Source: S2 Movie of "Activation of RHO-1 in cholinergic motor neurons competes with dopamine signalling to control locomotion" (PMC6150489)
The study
The authors use C. elegans to ask how the small GTPase RHO-1 (the worm RhoA) acts in neurons to influence locomotion, and whether dopamine signalling is involved. They compare strains by tracking single worms and measuring body curvature at five points along the body, and by other behavioural assays.

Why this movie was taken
It is the representative recording of nRHO-1* animals, which express constitutively active RHO-1 (G14V) from the unc-17 promoter in cholinergic neurons. Wild type and other genotypes are in separate movies. One worm is seen on a plate in a single greyscale transmitted-light panel, with no fluorescent marker shown. For tracking, 1-day-old adults were placed singly on plates with a lawn of OP50 bacteria, left 30 min, then filmed for 5 min with Worm Tracker 2.0.4; that this clip comes from those recordings is likely but not stated. The file has 711 frames, about half of them distinct. No clock or scale bar is visible in the frames supplied; frame interval and scale are not given.

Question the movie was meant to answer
What are the body posture and movement of an nRHO-1* worm on a plate over time?

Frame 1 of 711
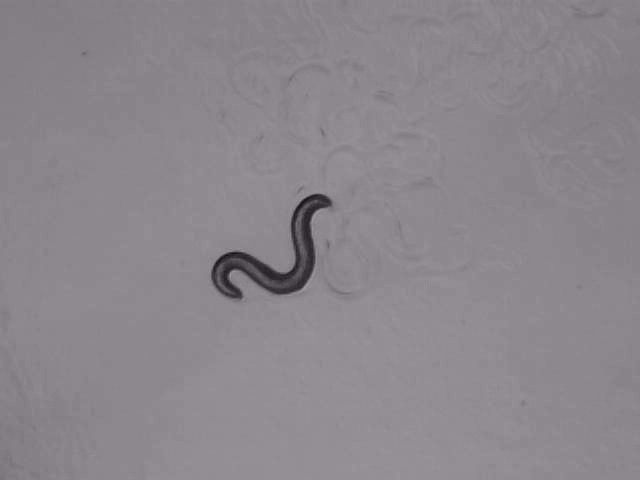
An adult C. elegans lies on its side and crawls by passing alternating dorsal and ventral bends along its body. Cholinergic motor neurons contract the body-wall muscle on one side and also excite GABAergic motor neurons that relax the opposite side, while stretch feedback helps carry each bend along. Acetylcholine release therefore helps set how deep the bends are.

In this animal, RHO-1 is locked in its active, GTP-bound form (G14V) in neurons using the promoter of unc-17, the vesicular acetylcholine transporter gene. In earlier work, active RHO-1 raised acetylcholine release, partly by inhibiting the diacylglycerol kinase DGK-1 so that diacylglycerol recruits UNC-13 to release sites. Other work also places NCA cation channels downstream of Rho. The movie tests how this altered drive shapes posture and travel, though neither release nor dopamine signalling is visible here.

The worm is now deeply bent: one end hooks back on itself, the midbody turns through nearly a right angle, and the other end curls over. The bends still alternate, so dorsoventral coordination appears preserved while their depth looks exaggerated. Small looping tracks in the lawn, probably its own, suggest it has been circling tightly. One frame cannot show direction or speed, and I cannot yet tell head from tail with confidence.

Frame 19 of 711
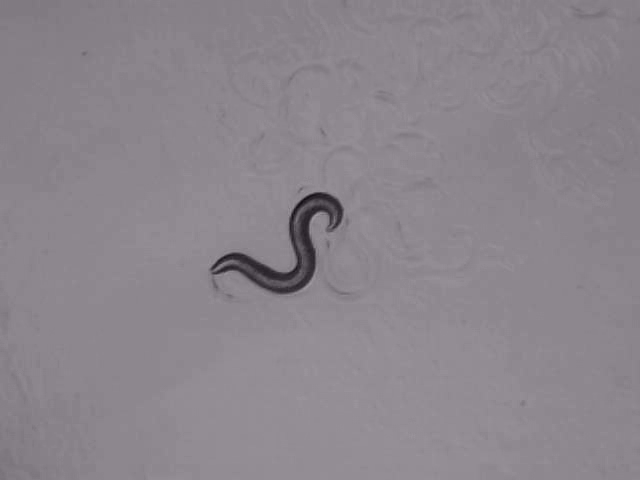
The worm is crawling along its own length, probably backward, with the end nearest the old looping tracks in the lead. That end advances steadily and curls into a deep hook, while the opposite end withdraws along its former curve, leaves a fresh groove and straightens. The midbody bend stays almost fixed on the plate as the body slides through it by roughly a sixth of its length, so the bends shift toward the trailing end relative to the body. That pattern means the muscle wave gives thrust with little slip, so active RHO-1 has not blocked propagation here.

The trailing end now shows a translucent taper like the head of the wild-type animal in the companion movie, where the pharynx probably replaces darker gut, while the leading end is darker. The tail therefore probably leads, in a reversal. In wild-type worms AVA interneurons drive this through A-type cholinergic motor neurons (PMC5780044), which should carry the transgene. The leading end keeps tightening its curl, probably because muscle on the inner side of that bend is strongly excited, which fits raised cholinergic drive but does not prove it. Without a frame interval, speed cannot be judged.

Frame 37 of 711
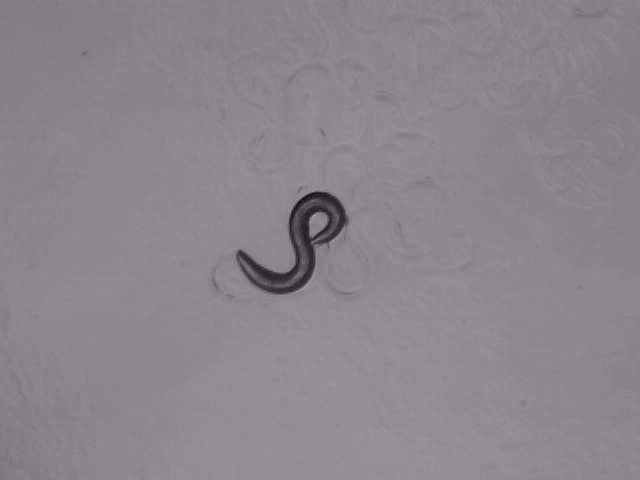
The worm keeps sliding along its own curve, probably tail first, until its leading end has curled far enough to meet the flank, closing a loop. The other end withdraws steadily from its groove, its terminal curl is lost, and the midbody bend stays anchored on the plate. The wave therefore still drives propulsion, but the leading end adds to the same-sided bend instead of starting the opposite one. Probably that side's muscle stays excited longer or more strongly than usual, as excess acetylcholine release could produce; weak opposing drive would look similar.

The trailing end keeps the translucent taper of a head, whereas the leading end is dark nearly to its point, so I still read this as a reversal. In wild-type worms, AVA interneurons and cholinergic A-type motor neurons drive backward crawling, and A-type neurons should carry this transgene. The loop shows how such bending could redirect travel into tight circles.

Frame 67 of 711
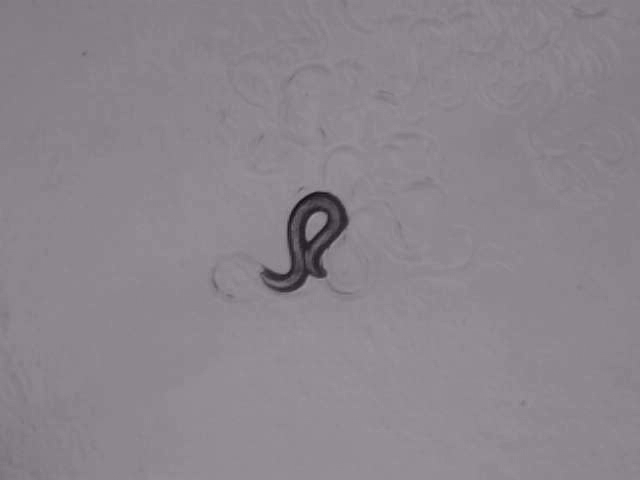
The worm slides on through its deep loop, and its leading end, probably the tail, now begins the opposite bend. That end first runs along the flank it had met, then emerges beside the body and curves outward, while the loop opens from round to teardrop-shaped. The switch to the opposite side is late, but it does happen.

The flank may first have deflected the tip passively, but its outward curl suggests that muscle on the other side is now contracting. Motor neurons for both sides therefore probably still alternate, with each bend running unusually deep before the switch. Prolonged excitation by acetylcholine or slow relaxation of the contracted side could each explain that.

The trailing end withdraws along its curve by roughly an eighth of body length, so the lower bend now sits near that tip. It stays paler inside than the emerging leading end, as expected for a head trailing in a reversal.

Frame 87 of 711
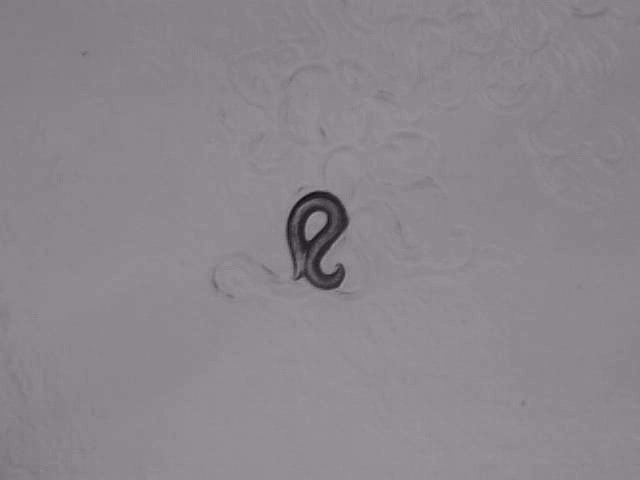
The worm completes the switch to the opposite side: its leading end, probably the tail, now curls away from the flank into a deep hook, turning by about half a circle. Because the hook tightens as the tip moves away from the flank, simple deflection no longer explains it. Muscle on the newly inner side is probably contracting, so drive to both sides still alternates, and both bends run very deep. That points to excess bend depth on both sides, not a fixed bias to one side, and raised acetylcholine release could produce it.

The teardrop loop stays nearly fixed on the plate as the body slides through it, so propulsion remains effective with little slip. The trailing end withdraws steadily from its groove and straightens as its bend passes off the tip, leaving two opposed bends.

The trailing end now shows its translucent, slim taper clearly, which is what the head looks like in the wild-type animal filmed in the companion movie. This supports a reversal that is still going on.

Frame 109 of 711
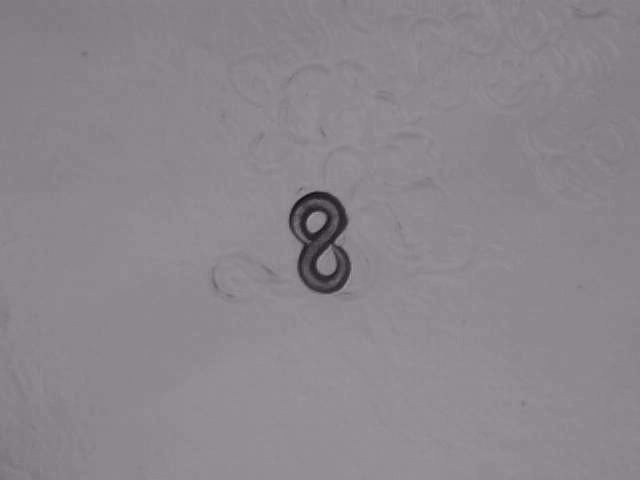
The worm now bends its leading end, probably the tail, as deeply to the second side as it did to the first, until the tip meets its own flank and the body forms a figure of eight. The matching closed loops strengthen the idea that drive is excessive to dorsal and ventral muscle alternately, rather than biased to one side. Probably each side contracts too strongly or for too long before the switch; raised acetylcholine release could cause this, but weak GABAergic relaxation of the opposite side could look similar.

Propagation remains intact: the first loop holds its place on the plate as the trailing end slides up to the crossing, and both tips move by roughly an eighth of body length. As the straighter trailing segment withdraws, more curved body replaces it and the loop becomes rounder. The worm therefore spends its thrust following a long, folded path, with almost no net displacement. Within this one reversal it has closed a loop to each side.

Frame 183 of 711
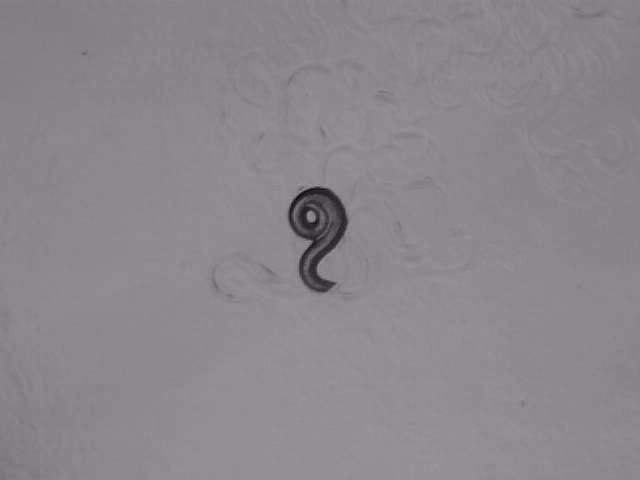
The worm has reversed its direction along its body axis and is now probably crawling forward. The end that was leading pauses, then withdraws around the lower loop, by roughly a quarter of body length, leaving a faint groove. The former trailing end advances, but instead of retracing its old groove it turns inside the upper loop and winds into a spiral. The withdrawal starts slowly and then quickens, while the outer loop stays almost in place, so the wave still drives sliding with little slip.

In wild-type worms, AVB and PVC interneurons promote forward crawling through B-type motor neurons and AVA promotes backward crawling through A-type (PMC5780044), so that switch probably still works here. The head keeps bending to the side of the loop it already lay in for more than a full turn, suggesting prolonged excitation of that side or weak opposing drive. Self-contact may also guide it.

The withdrawing tip is dark and ends in a fine spike, like the trailing tail of the wild-type animal in the companion movie. Wild-type escape reversals of several body bends often end in an omega turn, when the head bends steeply ventrally as forward crawling resumes (PMC3614513). This coil looks like an exaggerated turn of that kind, though which side is ventral cannot be seen.

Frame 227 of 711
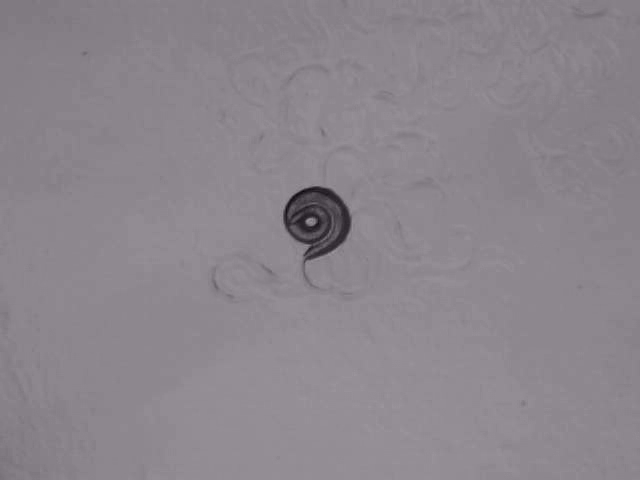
The worm keeps crawling forward into its own coil, and almost the whole body now bends to one side. The withdrawing end slides back by roughly a sixth of body length, leaving a thin, stationary groove, until the opposite bend has nearly passed off its tip. The coil widens slightly as more body feeds in, while its centre stays open and almost fixed, so propulsion continues with little net travel.

During this turn one side dominates, which qualifies my idea of balanced, alternating excess. Probably cholinergic head motor neurons such as SMD, which should carry the transgene, help hold that side contracted, while B-type neurons and stretch feedback pass the bend backward. The surrounding body may also keep the leading end inside the spiral. Only in the last frames does that end begin to straighten and point outward across the neighbouring turn, so the one-sided contraction may be ending at the head.

The withdrawing end is dark, and the fine line behind it is the groove it leaves, as behind the tail of the wild-type animal. That supports forward crawling into an overextended omega-like turn.

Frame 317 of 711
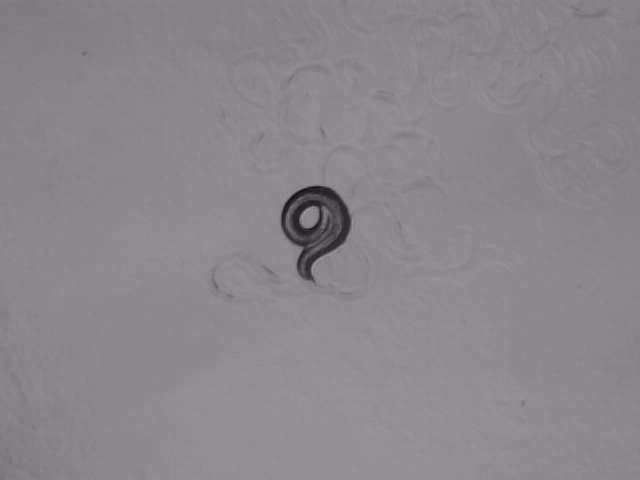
The worm drives its head out of the spiral, then switches direction and backs out of its coil. The head first straightens and crosses the neighbouring turn until its tip pushes out the coil's outer edge, while the tail slides in slightly further. Muscle on the inner side has therefore probably relaxed there, although the head is too enclosed to show a clear opposite bend. The head then withdraws the way it came and retreats about half a turn around the coil as the centre opens. The tail advances slowly at first, then clearly faster late in the interval, following its old groove and forming the opposite bend.

In wild-type worms, AVA and A-type motor neurons drive such backing, so that switch probably still works here. The head's contact with its own body may have helped trigger it, but the movie cannot test that. The new opposite bend at the tail shows that the one-sided contraction was not locked, which supports my earlier idea of deep but still alternating drive, with switches that come late. The coil's outer wall otherwise stays nearly in place, so the worm again spends its movement sliding along a folded path, with little net travel.

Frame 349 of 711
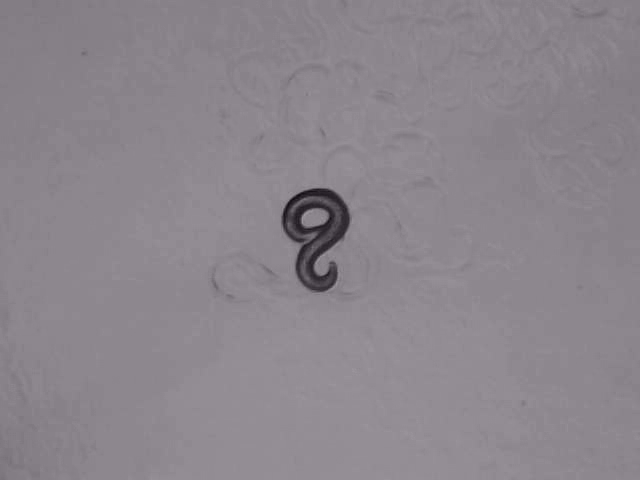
The worm keeps backing out of its coil and deepens the opposite bend at its leading end, probably the tail. The inner tip retreats along the coil until it reaches the body at the crossing, reducing the spiral to a single loop. The outer end meanwhile advances by about a sixth of body length and curls up into a hook, at a fairly steady pace after a slow start. The loop's outer wall hardly shifts, so the worm still slides with little slip.

The leading end now turns inside its old groove, so that groove no longer explains its path. Muscle on the newly inner side is probably contracting strongly, which supports deep, alternating drive over a fixed one-sided bias. Excess acetylcholine release or weak opposing relaxation would both fit.

The hooked tip looks blunt because it is strongly curled, but it stays dark, while the retreating inner end is translucent as it comes free of the coil. That still favours a reversal, driven by A-type motor neurons.

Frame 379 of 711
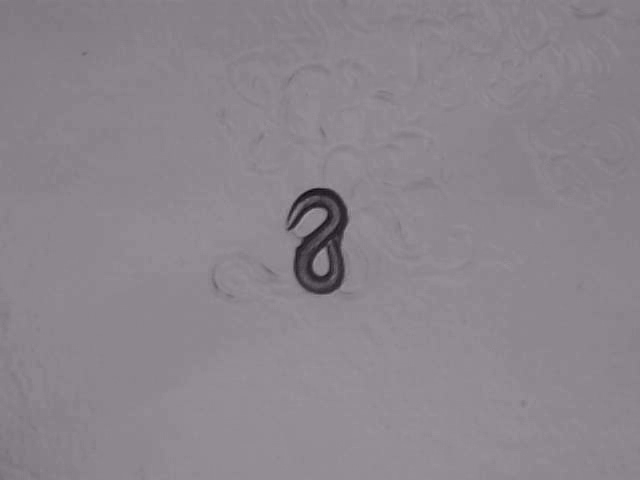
The worm carries the bend at its leading end through to another closed loop. That end, probably the tail, curls up until it meets its own flank about midway through the interval, then presses along it toward the crossing. The trailing end meanwhile withdraws around the upper loop, comes free of the crossing and straightens, most clearly at the end. The upper bend barely shifts on the plate, so the body again slides through it with little slip.

This repeats the earlier figure of eight, so deep bending toward both sides recurs and is not a single failed turn. Excess acetylcholine release probably prolongs each contraction, though weak opposing relaxation would still fit.

The freed trailing end shows a long, translucent taper with dark edges, as the head does in the wild-type animal filmed in the companion movie. Both figures of eight therefore formed during reversals, and A-type motor neurons, which should carry the transgene, probably drove the deep tail bends.

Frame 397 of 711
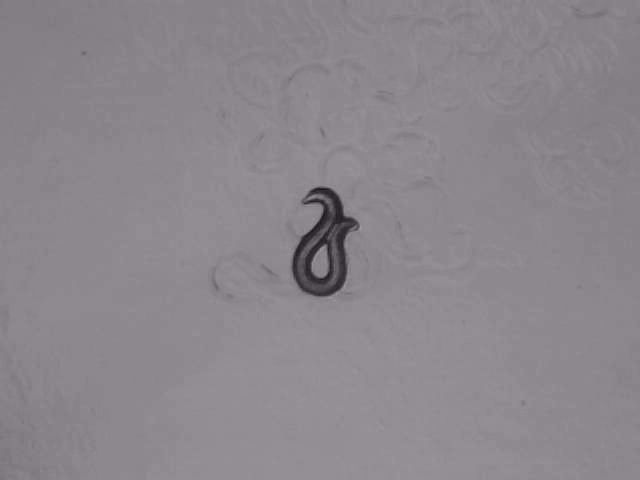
The worm now switches bending side at its leading end: the tip slides out along the flank it was pressed against, then curves away from it to start the opposite bend. At the same time the trailing end withdraws steadily around the upper bend by roughly an eighth of body length, leaving a faint groove, while the lower loop stays almost in place. The wave still drives sliding with little slip.

The flank probably helps deflect the tip, but its growing outward curve suggests that muscle on the new inner side is contracting too. This repeats the earlier late escape from a closed loop, supporting deep but alternating drive. Prolonged cholinergic excitation or slow relaxation of the old side would both fit.

The freed leading tip is dark, and looks rounded because it is curled, whereas the trailing end is translucent along its taper, so the head is probably trailing. The reversal continues, probably through A-type motor neurons, and the opening run, led by this same end, was probably a reversal too.

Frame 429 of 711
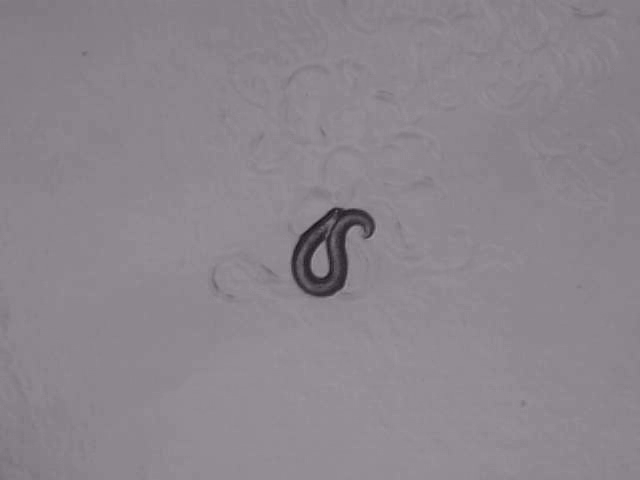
The worm carries the new bend on its leading end, probably the tail, into a deep hook of about half a circle, while the old upper bend passes off its trailing tip. The trailing end straightens and withdraws fairly steadily, by roughly a sixth of body length, until its tapered tip reaches the crossing. The lower loop barely moves, so the body still slides through it with little slip. The hook keeps tightening clear of the flank, so active muscle contraction, not deflection, now best explains it.

Just two opposed bends remain, and the lower loop takes up well over half the body. With so little slip, a bend that long means the leading end kept bending to one side over a long distance before switching. That favours prolonged contraction per side, beyond simply stronger contraction. Altered excitability through NCA channels is a good candidate for the delay: in other work, losing NCA function suppresses the loopy posture of activated Gq mutants more strongly than losing the PLCβ branch, and dgk-1 mutants are not loopy (PMC5638609). Excess acetylcholine release could still contribute. The head trails here, so this remains a reversal.

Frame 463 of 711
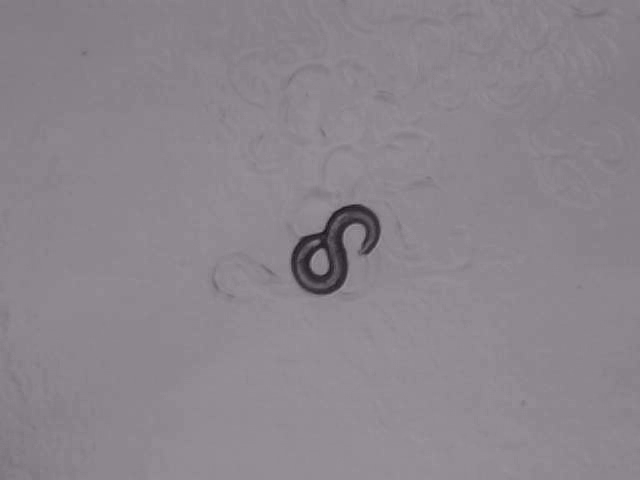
The worm keeps backing along its figure-of-eight path, lengthening the bend at its leading end, probably the tail, as the old bend shortens from behind. The trailing tip withdraws fairly steadily along the flank by roughly an eighth of body length, turning the lower loop from a teardrop into a rounder ring. That loop's outer wall stays almost fixed, so the muscle wave still drives sliding with little slip.

The leading hook now takes in more of the body but becomes broader, not tighter, and its last segment straightens slightly. This refines my account of ever-tightening contraction: the same-side bend is being extended over more body, with no clear switch yet. Prolonged cholinergic drive to that side would fit, as would weak opposing relaxation, and neither is visible here. The leading tip looks pointed again, unlike its rounded appearance on leaving the flank, so tip outline varies with posture and is a poorer guide to head and tail than the translucent taper of the trailing end.

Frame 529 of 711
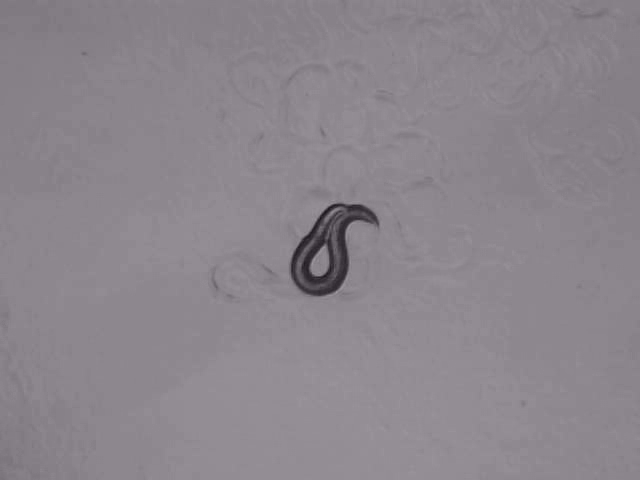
The worm switches travel direction for the third time and is now probably crawling forward. Its tail first holds nearly still in the hook, then backs out along the same curve, slowly at first and faster late in the interval. The head advances from the crossing, sliding beside the flank and over the upper bend. Both ends shift by roughly an eighth of body length while the loop's outer wall barely moves, so propulsion still involves little slip.

This switch again supports intact command between opposite travel directions, here from AVA and A-type motor neurons to AVB, PVC and B-type. Before it, while the tail hardly moved, the head lifted along the flank and settled back, a small side movement that travel alone does not explain.

Unlike after the earlier switch into forward crawling, the head does not spiral inward: its side of the loop straightens into a teardrop. The adjacent flank may be guiding it, and whether muscle actively drives its outward course is not yet clear.

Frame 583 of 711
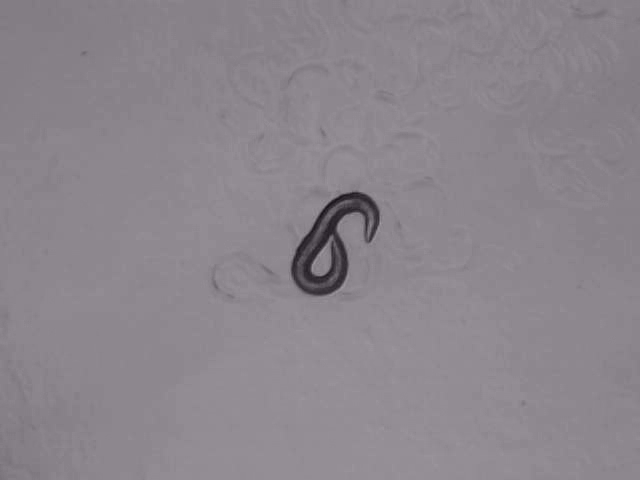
The worm keeps crawling in its reversed direction, probably forward, and its head now curls to the same side as the lower loop. That end slides over the upper bend, passes the withdrawing tail, straightens briefly, then winds into a hook. The tail retreats to the crossing, so roughly a quarter of a body length passes fairly steadily through a loop that barely shifts, which again means little slip.

Although the outline resembles the earlier figure of eight, loop and hook now bend one way, separated by a straighter stretch. The head's straight course was therefore a pause in a one-sided turn. In the earlier forward run the head also kept to one side, but to the opposite side of the body. Each time it continued the bend of the loop in which it had been lying. That argues against a fixed dorsal or ventral bias, and suggests that drive or stretch feedback from an existing bend persists. The groove left by the earlier tail hook may also guide it.

Once clear of the body, the leading end is translucent along its taper while the withdrawing end is dark, so the head leads and B-type motor neurons probably drive this run.

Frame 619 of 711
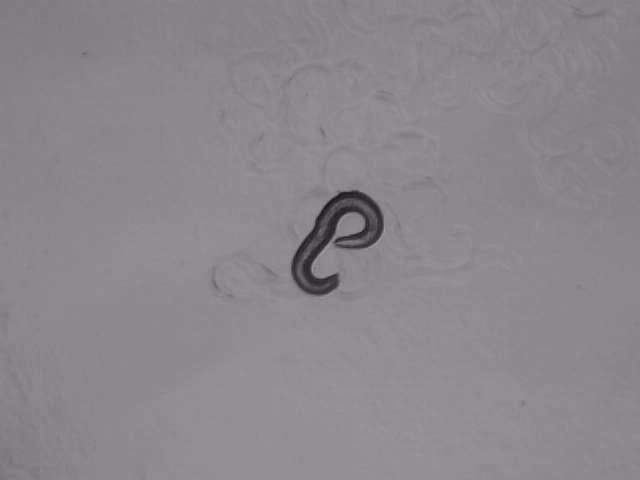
The worm keeps crawling forward and bends its head further to the same side, until the tip reaches or nearly touches its own flank. The tail withdraws fairly steadily from the crossing and around the lower bend, by roughly a sixth of body length, opening the lower loop. The outer walls of both bends barely move, so propulsion still has little slip.

The leading end is long and translucent, and the withdrawing tip, now clear of the body, is dark, so forward crawling driven by B-type motor neurons is the better reading. The sequence, a reversal and then a steep head bend toward the flank as forward crawling resumes, resembles a wild-type omega turn (PMC3614513), in which SMD and RIV head motor neurons have been implicated.

The hook tightened before it neared the flank, so contact did not start it. The first forward coil went to the other side of the body, so both cannot be ventral, as typical escape omega turns are. Excess cholinergic drive could deepen either turn, as could weak opposing relaxation. The head straightens slightly at the end, but no opposite bend is clear.

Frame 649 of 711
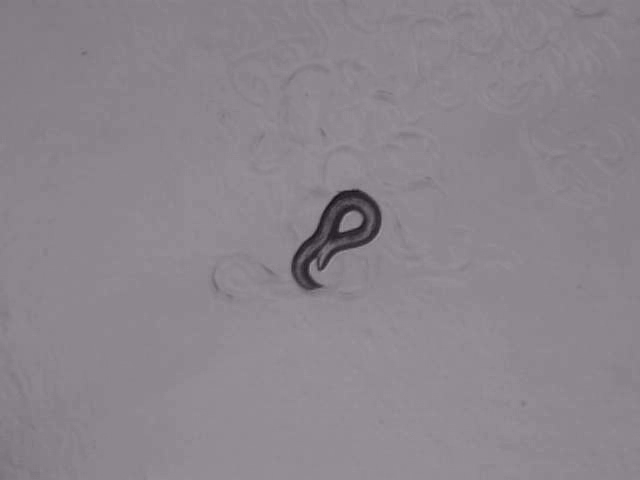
The worm now starts an opposite bend at its head, late and only after that side's loop has closed. The tip meets the flank, presses there, then slides along it and in the final frames turns away into a gap. In wild-type omega turns the head also slides along the body (PMC3614513), so this part resembles normal turning. The flank probably deflects the tip first, but its outward turn suggests that muscle on the other side is beginning to contract, so drive can alternate in forward crawling too.

The tail withdraws gradually around the lower bend by roughly a tenth of body length, while the upper loop keeps its outer wall in place and narrows to a teardrop, so propulsion continues with little slip. Prolonged cholinergic excitation, perhaps through excess acetylcholine release, still fits this late switch; slow relaxation of the old side would too.

The withdrawing tip has gone from blunt to pointed, so its outline is a poor guide, but it stays dark while the emerging leading tip is translucent.

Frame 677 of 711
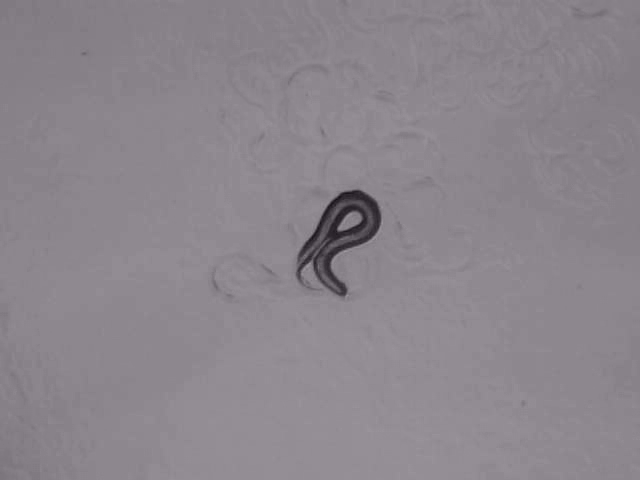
The worm completes the switch begun in the last note: its head emerges steadily from beside the flank by roughly an eighth of body length and forms an opposite bend of nearly a right angle. The bend persists as the tip moves into open space, so muscle on the new inner side is probably contracting, not just being deflected. Both travel directions therefore allow dorsoventral alternation, with a late switch, as prolonged cholinergic excitation or slow relaxation would give.

The tail withdraws by a similar amount along its groove, and the loop barely shifts, so sliding remains efficient.

The leading tip is rounded, and the trailing end seems to narrow into a long whip, but the edges of its groove probably lengthen that outline. The direction has not changed since the last switch, so the head still leads, probably driven by B-type motor neurons.

